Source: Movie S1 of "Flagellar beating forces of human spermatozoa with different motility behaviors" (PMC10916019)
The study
The authors use Fluidic Force Microscopy (FluidFM), an atomic force microscope with a hollow microfluidic cantilever, to measure forces from the beating flagella of single live human spermatozoa. Semen came from men undergoing routine infertility investigations; sperm were prepared by swim-up and diluted in a HEPES/bicarbonate-buffered medium.

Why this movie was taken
It illustrates the handling of a single sperm cell with the FluidFM probe. The cantilever has a 2 µm aperture; negative pressure through it is used to catch and hold a cell, and positive pressure (1000 mBar) to let it go. It is a single-panel, monochrome transmitted-light movie (40X objective, CCD camera), with no fluorescent marker or labelling. The large object entering from the left is the cantilever. No clock or scale bar is visible in the frames seen, and the frame interval is not stated. The motility group of the cell, and which handling steps this file covers, are not stated.

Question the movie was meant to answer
How does a single spermatozoon behave when handled with the pressure-controlled probe, and what is its condition?

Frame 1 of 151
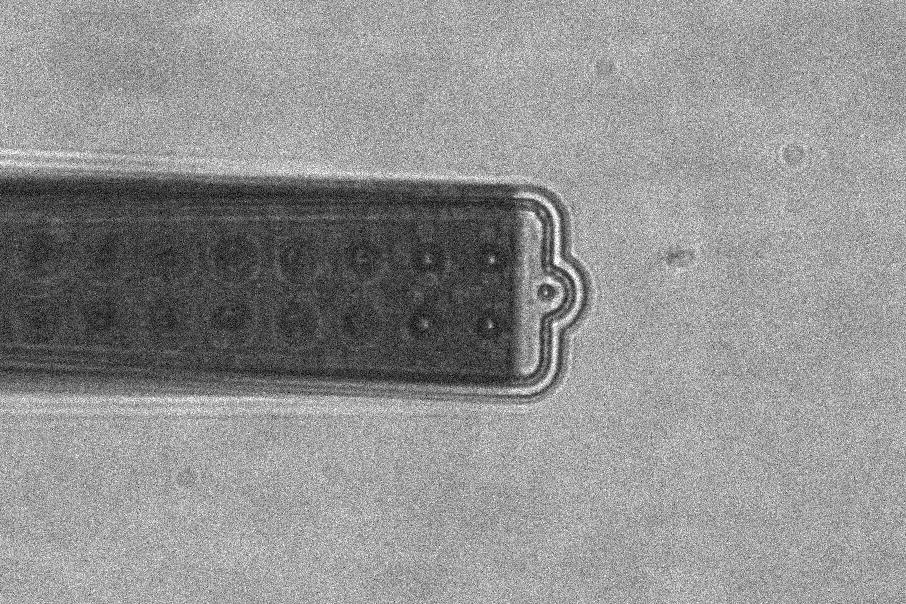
A human spermatozoon is a motor with a payload. The head, roughly 5 µm long, carries condensed DNA and the acrosome, the midpiece holds mitochondria, and a flagellum of about 50 µm drives the cell. Along its 9+2 axoneme, dynein arms burn ATP to slide neighbouring microtubule doublets, and structural links turn that sliding into travelling bends that push on the fluid. ATP from glycolysis and mitochondria powers the beat, while calcium, pH and cAMP tune its shape and frequency. The bicarbonate in this medium can support motility through soluble adenylyl cyclase.

The experiment sets suction against this motor. A cell held at the 2 µm aperture cannot swim away, so a working flagellum should tug on the cantilever or swing around its anchor, whereas an immotile one would only be carried by the probe and the flow.

At present a small, elongated body, probably a sperm head, sits ahead of the probe, roughly four head lengths from the aperture and a little off the probe's long axis. No flagellum can be followed from it back to the aperture, so one frame cannot tell a free cell from one held by a tail too thin or too far out of focus to see. The fainter round bodies nearby could be debris or other cells. Nor can one frame show whether anything is beating, so motility and viability remain open.

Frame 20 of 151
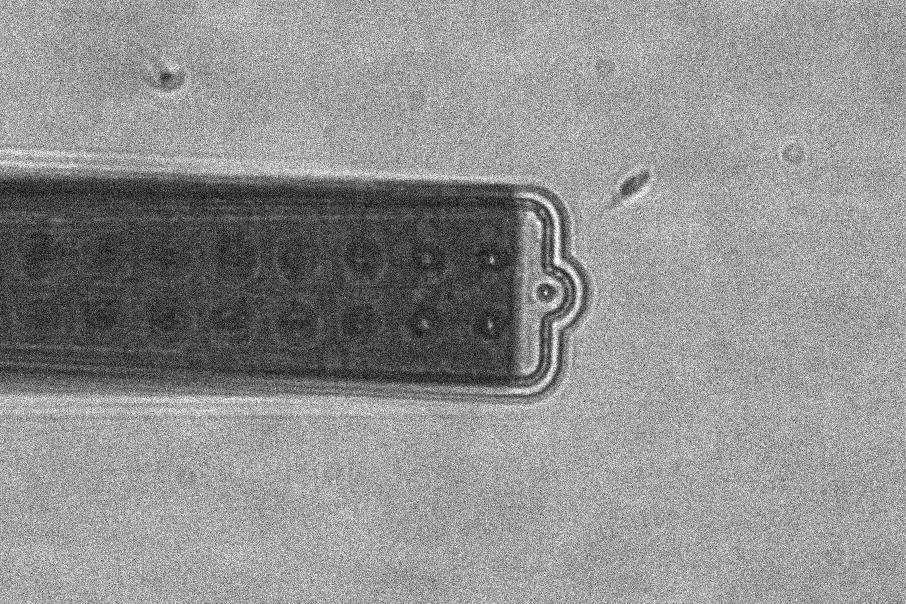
The spermatozoon is alive and motile, and suction probably holds it by its tail. Its head sweeps sideways on an arc of nearly constant radius around the aperture, its tapered neck points back toward the cantilever, and a faint trace of flagellum shows briefly between them. A free cell would swim off along its axis. Suction probably grips the flagellum partway along, leaving the stretch nearest the head to bend and turn its thrust into a swing around the anchor.

On top of small swings of a few degrees, the whole cell slowly pivots, from about 16° off the probe's long axis to 40° and more, at a little over 1° per frame. In other work, human sperm tethered by the head also turn around their anchor, at a rate set by asymmetry in the beat (PMC5680276), so an asymmetric beat is a likely cause here.

The head also alternates between a pale, broad profile and a dark, narrow one, as expected if the flattened human head is rolling or tilting, though focus may contribute. Two other cells, probably free-swimming sperm, appear beside the cantilever shaft: one skims the edge of the field and is gone within a few frames, and another enters late in the interval.

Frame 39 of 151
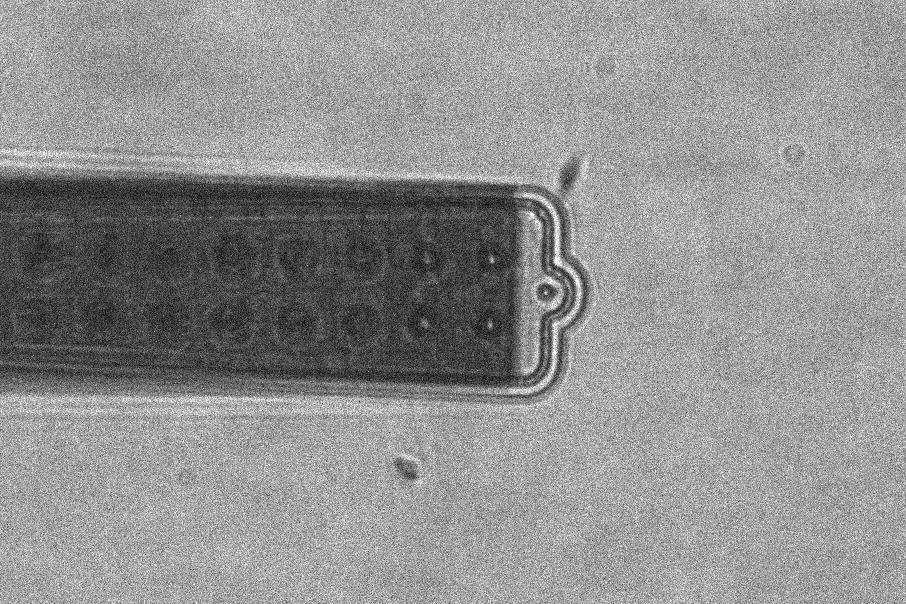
The held spermatozoon is still beating against its anchor, and the grip has not failed. Its slow pivot continues: while the head swings back and forth by several degrees from frame to frame, its average direction turns from about 50° off the probe's axis to nearly 80°, which brings it in beside the cantilever's corner with the neck still pointing toward the aperture. The head stays roughly three and a half to four head lengths from the aperture, well short of a full flagellum, which supports a grip partway along the tail. That distance shortens at several moments, when the head often fades from focus, so the swing is probably three-dimensional, with the free stretch of flagellum bending or tilting out of the focal plane. The irregular spacing of the swings gives no beat frequency, since frames are probably too sparse to resolve individual beats.

The second cell serves as a free-swimming comparison. It reaches the cantilever, can be followed as a faint dark body crossing within the shaft's outline, and emerges on the far side. It averages a little under one head length per frame, in alternating longer and shorter steps, while its head switches between broad and narrow, consistent with yaw and rolling. Its escape suggests suction acts only close to the aperture.

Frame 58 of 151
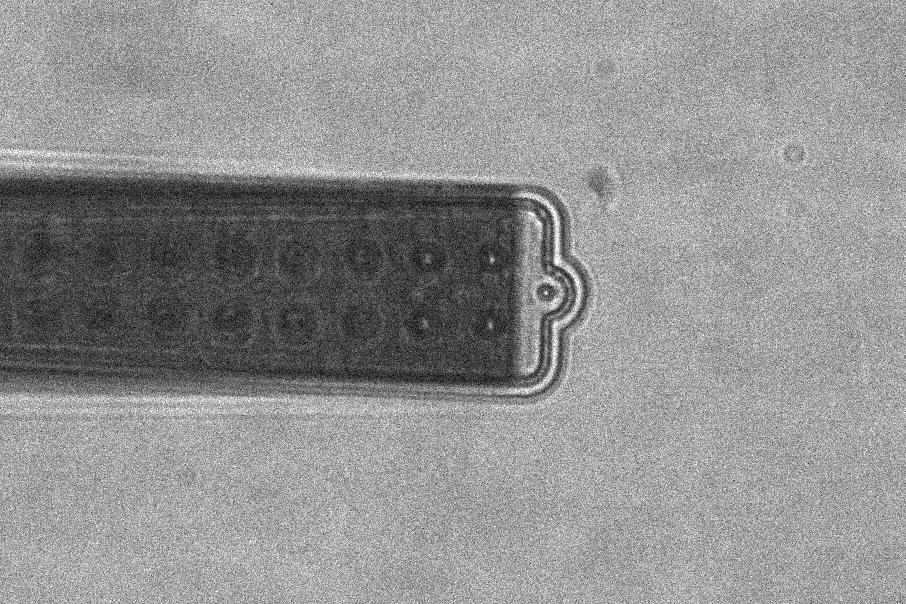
The held spermatozoon keeps beating without working itself loose, but its slow pivot has stopped. Its head now swings through an arc of roughly 35° beside the cantilever's corner, moving by about 11° from one frame to the next, around an average direction that no longer changes. The halt could come from the corner getting in the way of the neck, or from the beat's sideways push being balanced at this angle. The head stays about three to four head lengths from the aperture, so the flagellum is neither slipping out nor being drawn in appreciably, and suction still withstands its pull.

The head's orientation is at most loosely linked to the swing. It is broad and pale in several outward swings, and often narrow and dark close in, yet it also fades at two moments when it lies close to the corner. A flat paddle on a flagellum bending out of plane would roll or tilt this way, although changing focus could produce part of the contrast.

The second cell keeps swimming away and leaves the field, briefly showing a faint trailing flagellum, which strengthens its identification as a free sperm.

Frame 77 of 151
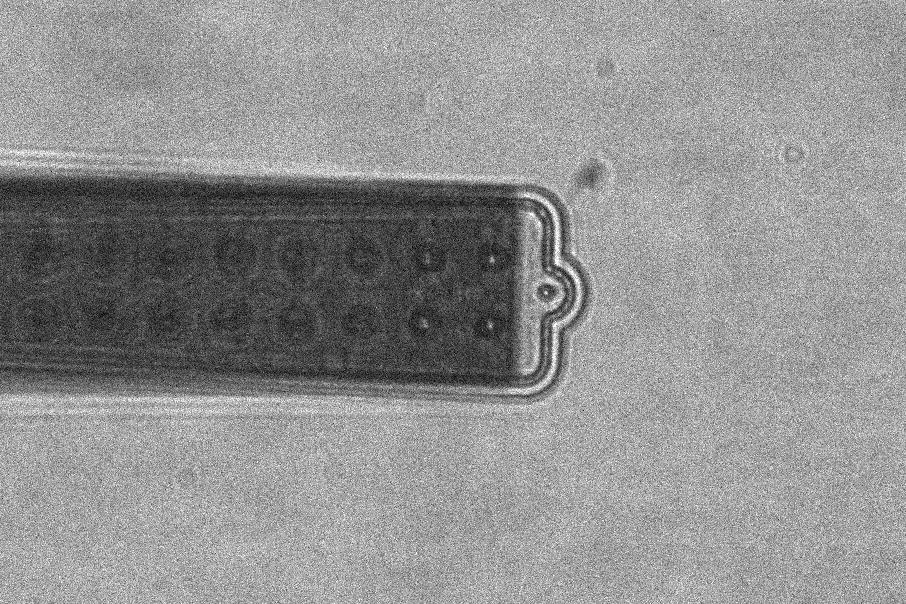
The held spermatozoon is still beating, and its tether can now be seen directly. Midway through the interval, as the head swings outward, the neck and proximal flagellum come into focus as a gently curved strand running back to the cantilever's edge, toward the aperture. This supports suction gripping the tail. At three to four head lengths from the aperture, the midpiece probably lies free, with the grip farther along, in the principal piece. Sustained beating suggests the axoneme near the head still has ATP and is not disabled by the clamp.

The head swings in to the corner and out again repeatedly, over roughly 30° at nearly constant reach, so the cell is neither escaping nor being swallowed, and its average direction holds steady. Orientation is not tightly tied to swing position, since the head can be faint and blurred close in and narrow and sharp when out. Rolling and movement in depth probably both contribute. Near the end a second, paler copy of the head appears beside the first, on the side away from the neck, most simply because the beat carried the head between two positions during one exposure.

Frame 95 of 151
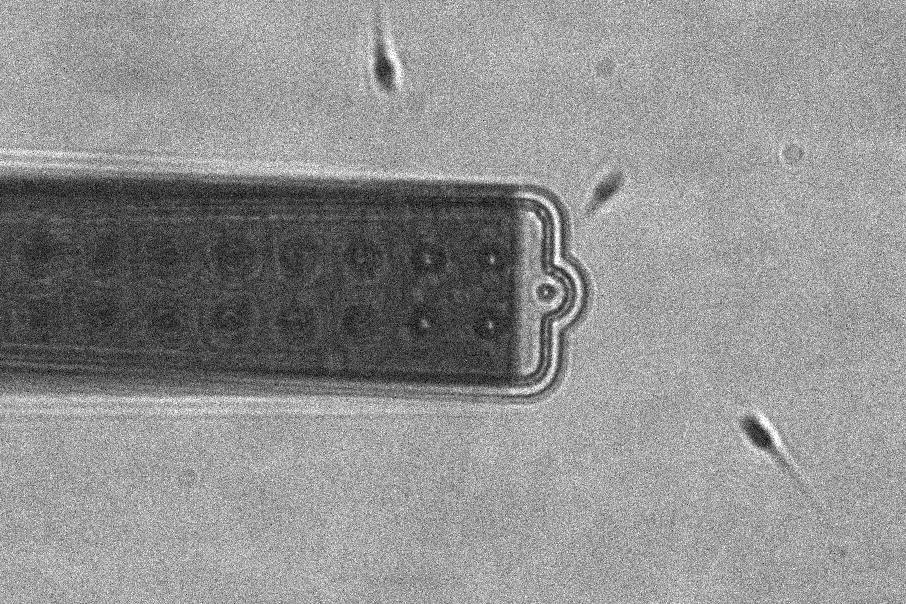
The held spermatozoon keeps beating, and its head reverses direction almost every frame. It swings between the cantilever's corner and positions up to about 40° farther out, shifting by about 12° per frame on average, with no stretch of rest, and it ends the interval swung outward with its narrow head and tapered neck lying along the tether. Its reach remains three to four head lengths, so the grip is still holding. The average direction does not drift, and the irregular order of in and out positions suggests that faster beats are being missed between frames.

Two more free sperm now enter, both head-first with flagella trailing. The one we can follow for longer covers about one head length per frame, with its head yawing as it goes. The cells head in different directions, so they are swimming, not drifting in a common flow. Their thrust moves them forward, whereas the tethered cell's is restricted mainly to swinging.

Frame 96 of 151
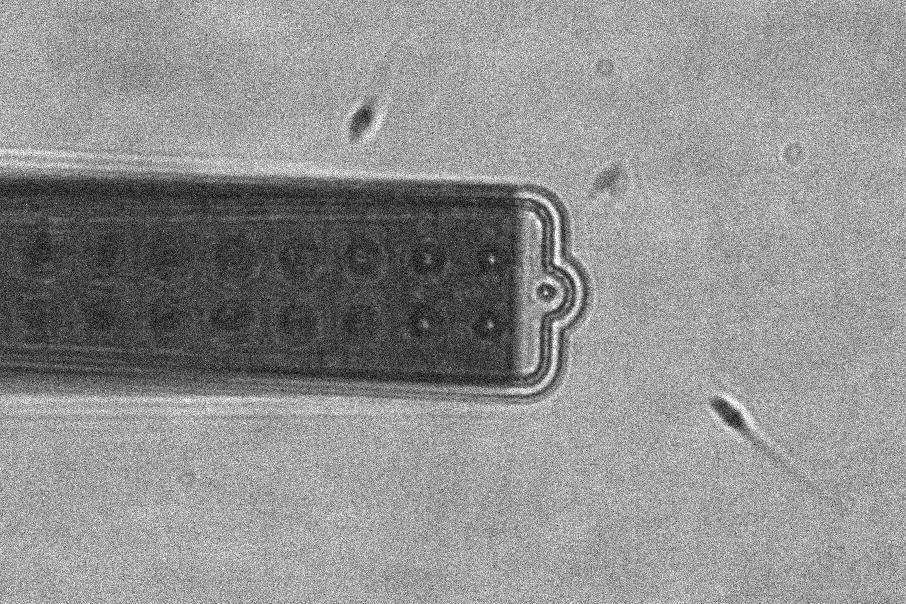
In this single-frame step, the held spermatozoon barely swings but probably moves in depth. Its head stays near the outward end of its arc, within a few degrees, while the sharp, tapered profile fades to a blur and the neck is almost lost. Out-of-plane bending of the free flagellum, with some rolling, would do this. The head is still tethered, so the grip holds.

The two free sperm show what unrestrained flagella achieve: one advances about a head length along its axis toward the cantilever, trailing a nearly straight proximal flagellum, and the other covers more than one and a half while its head turns by roughly 40°. That turn could be the head's side-to-side yaw with each beat or a real change of course. If they swim at the 25–50 µm/s typical of progressive human sperm, frames are probably 0.1–0.3 s apart, long enough for two or more beats to be missed at the roughly 20 Hz measured in head-tethered human sperm (PMC5680276).

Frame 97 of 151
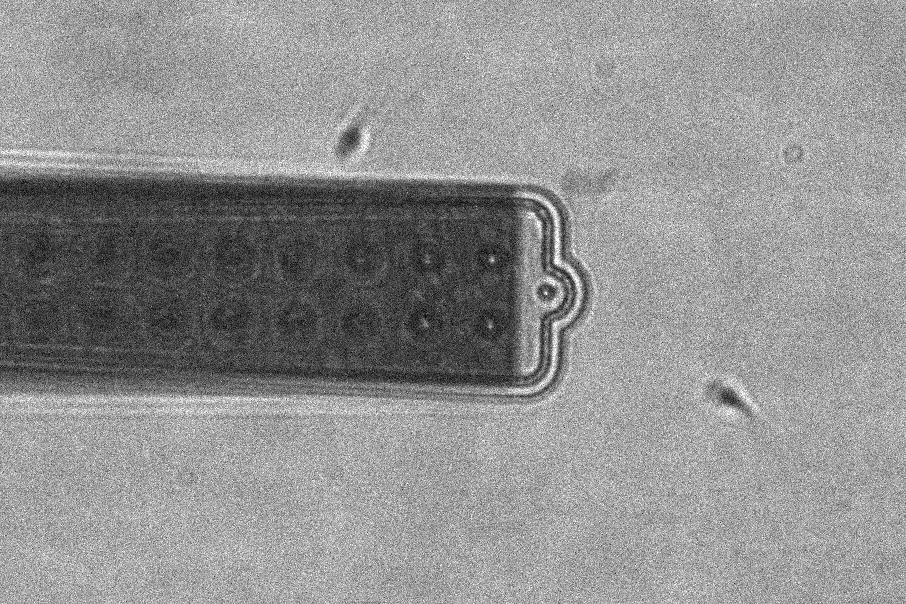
The held spermatozoon shows fast and probably out-of-plane beating here. Its head sweeps back toward the cantilever's corner, by perhaps 10–15°, and almost dissolves into a faint smear with no distinct neck. The smear has two pale lobes lying side by side around the anchor, each about the size of a head and some 14° apart. The simplest reading is a head caught near both ends of a sweep within one exposure, although a head and neck set at an angle, out of focus, cannot be excluded. The cell stays near its usual reach, with no sign of release.

The free sperm confirm that progress varies from step to step. The one beside the cantilever advances about two-thirds of a head length, roughly along its axis. The other shifts only about half a head length, much of it sideways, as its head appears broader and paler in front and most of its flagellum fades from view. Yaw and roll from the flagellar beat would explain this, so single steps are poor measures of swimming speed.

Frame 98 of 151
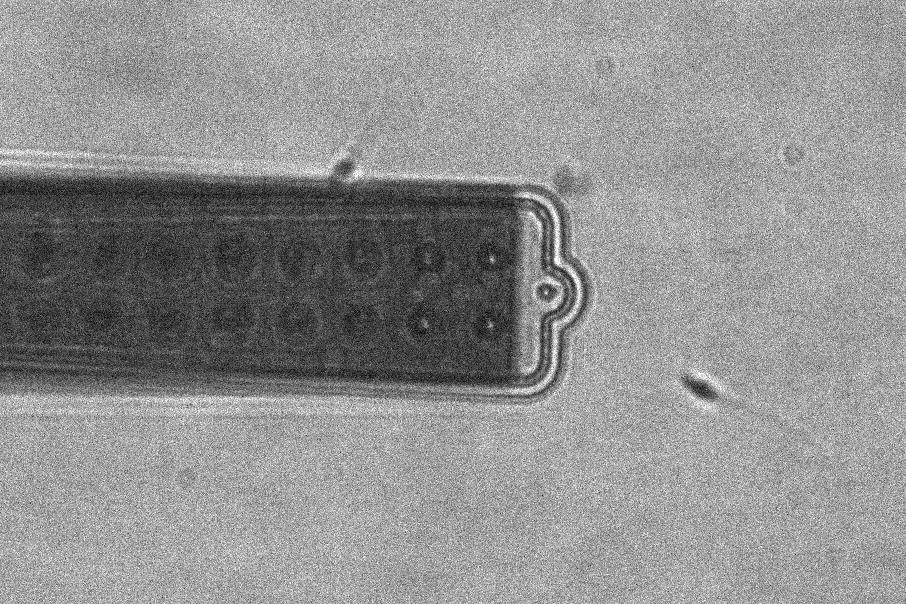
The held spermatozoon continues its inward swing, its head shifting only about 6° farther, to the cantilever's corner, at almost unchanged reach, so suction still anchors the tail. Its smear has gathered into a darker, rounder but still blurred body, probably because the head spent more of the exposure at the inward end of its sweep while still out of focus or tilted. A paler lobe persists on its outer side. The neck should lie between the head and the aperture, not beside the head, so the second lobe is more likely the same head at another point of its swing than a neck set at an angle. If so, the beat is fast compared with a single exposure.

Both free sperm advance about a head length. One now meets the cantilever's edge in projection, although nothing shows whether it touches. The other recovers from its short, sideways step: its head turns from broad to narrow and sharp, moves roughly along its axis, and its trailing flagellum comes back into view. That favours roll and yaw within an ongoing beat over weakened thrust.

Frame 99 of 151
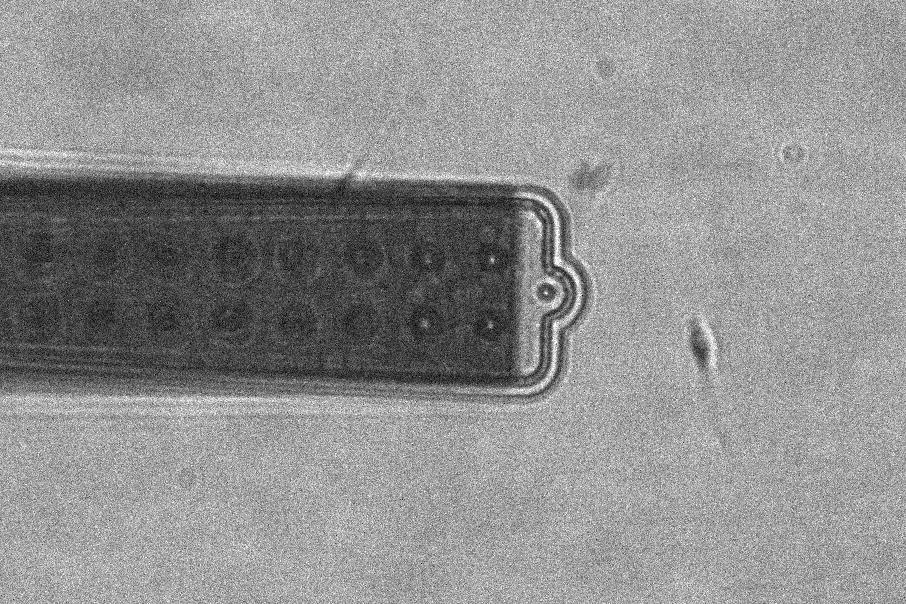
The held spermatozoon reverses its swing and heads outward again, its head moving about 10° away from the cantilever's corner at three to four head lengths' reach, so suction still grips the tail. The head stays faint and blurred but becomes a lopsided V, with one arm angled outward. As the arms lie beside each other rather than in line with the tether, this again looks most like one head smeared between two positions and tilts during the exposure, although a sharply bent neck could mimic it.

The free sperm ahead of the probe turns sharply, by about 45°, while covering a little over one head length. Its visible flagellum swings round with the head and trails in a gentle curve. Because the whole visible cell reorients, a real change of course is more likely than yaw alone, perhaps from a transiently asymmetric beat. It does not move straight toward the aperture, so suction is unlikely to be steering it.

The other free sperm's head disappears within the cantilever's outline, leaving its neck or proximal flagellum trailing outside, so it has probably swum on above or below the probe.

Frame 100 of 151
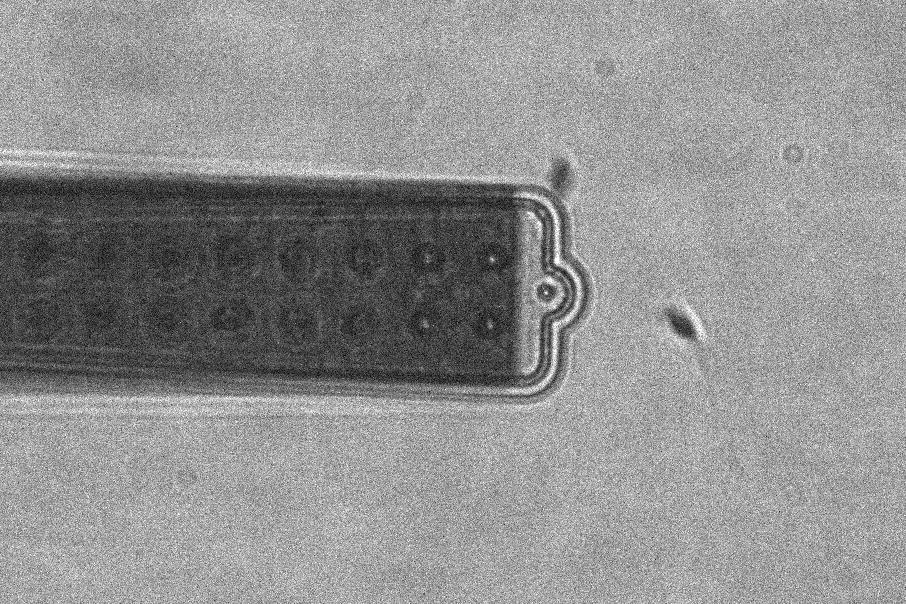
The held spermatozoon swings back to the cantilever's corner after its brief outward turn, its head moving roughly 13° inward at three to four head lengths' reach, so suction still anchors the tail. The V seen last time gives way to one darker, compact oval, lying nearly along the tether. The head was probably near a turning point of its swing, moving little during the exposure, whereas it had been travelling quickly during the previous one. Either way, the cell is actively beating.

The free sperm ahead of the probe advances nearly a head length and turns its head another 30–40°, now slanting toward the cantilever. Its visible flagellum lags behind this turn, leaving a bend behind the head. This weakens my earlier preference for a true course change, since large head yaw during each beat could explain both turns. Its path still misses the aperture, giving no sign of capture.

The other free sperm's trailing tail has now disappeared within the cantilever's outline, consistent with continued swimming above or below it.

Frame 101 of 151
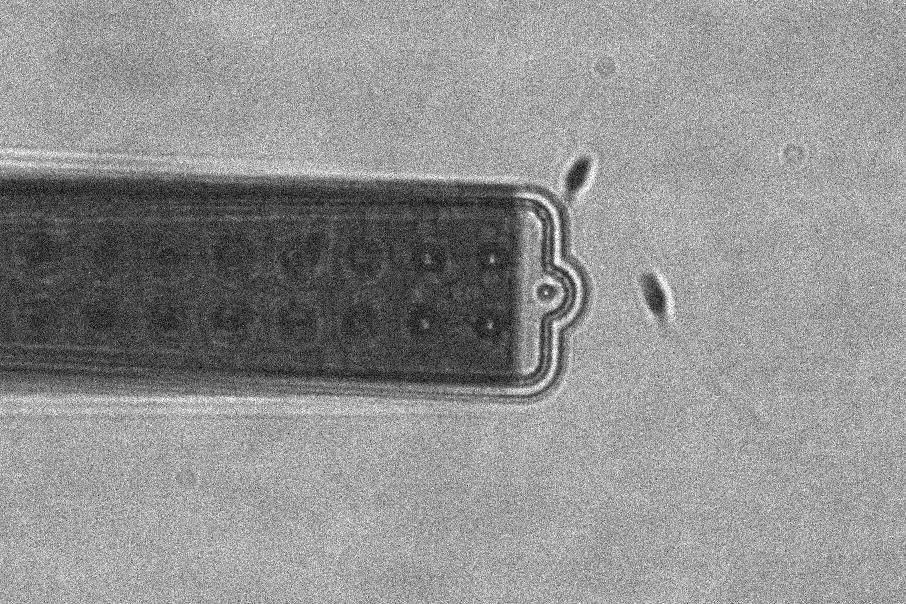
The held spermatozoon reverses again, its head swinging about 10° outward from the cantilever's corner at roughly three head lengths' reach, so suction still grips the tail. Its head returns from a blurred oval to a sharp, narrow profile, and the neck reappears. Because the cantilever's edges stay equally crisp, the beating flagellum has probably brought the head back into the focal plane, with some rolling. The head leans slightly farther outward than the line from the aperture, which fits a bent proximal flagellum rather than a rigid tether.

The free sperm advances about one head length while its head turns back by roughly 25–30°, toward a path crossing in front of the probe. Its displacement lies between its last two headings, supporting yaw about a mean path, although some net course change remains possible. It is now about three head lengths from the aperture but shows no clear acceleration or deflection into it, so capture is not evident.

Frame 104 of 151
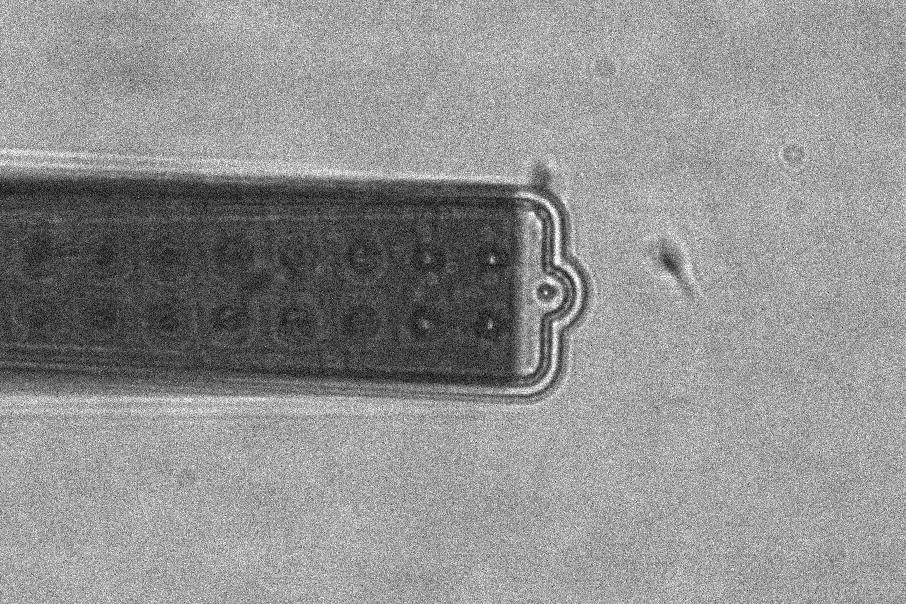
The held spermatozoon stays anchored while its head completes a full reversal: it swings outward by about 9°, returns almost as far, then sweeps a further 20° or so inward to the cantilever's edge. The last step is the largest, though missed beats could make such single-step differences misleading. Its head pales when farthest out, sharpens on the way back and becomes a faint blur at the edge, so the free flagellum is probably bending out of plane and rolling the head. A slightly longer reach at the outer point, with the neck visible, suggests a straighter tether rather than slipping, because the reach shortens again.

The free sperm passes the aperture uncaptured, moving away from it by about half a head length. It first shifts sideways with its head foreshortened, then advances about two-thirds of a head length, then barely progresses as its head tilts toward the probe. Its flagellum alternates sides, supporting yaw and roll. A dark body moving beneath the cantilever's outline is probably the other free sperm.

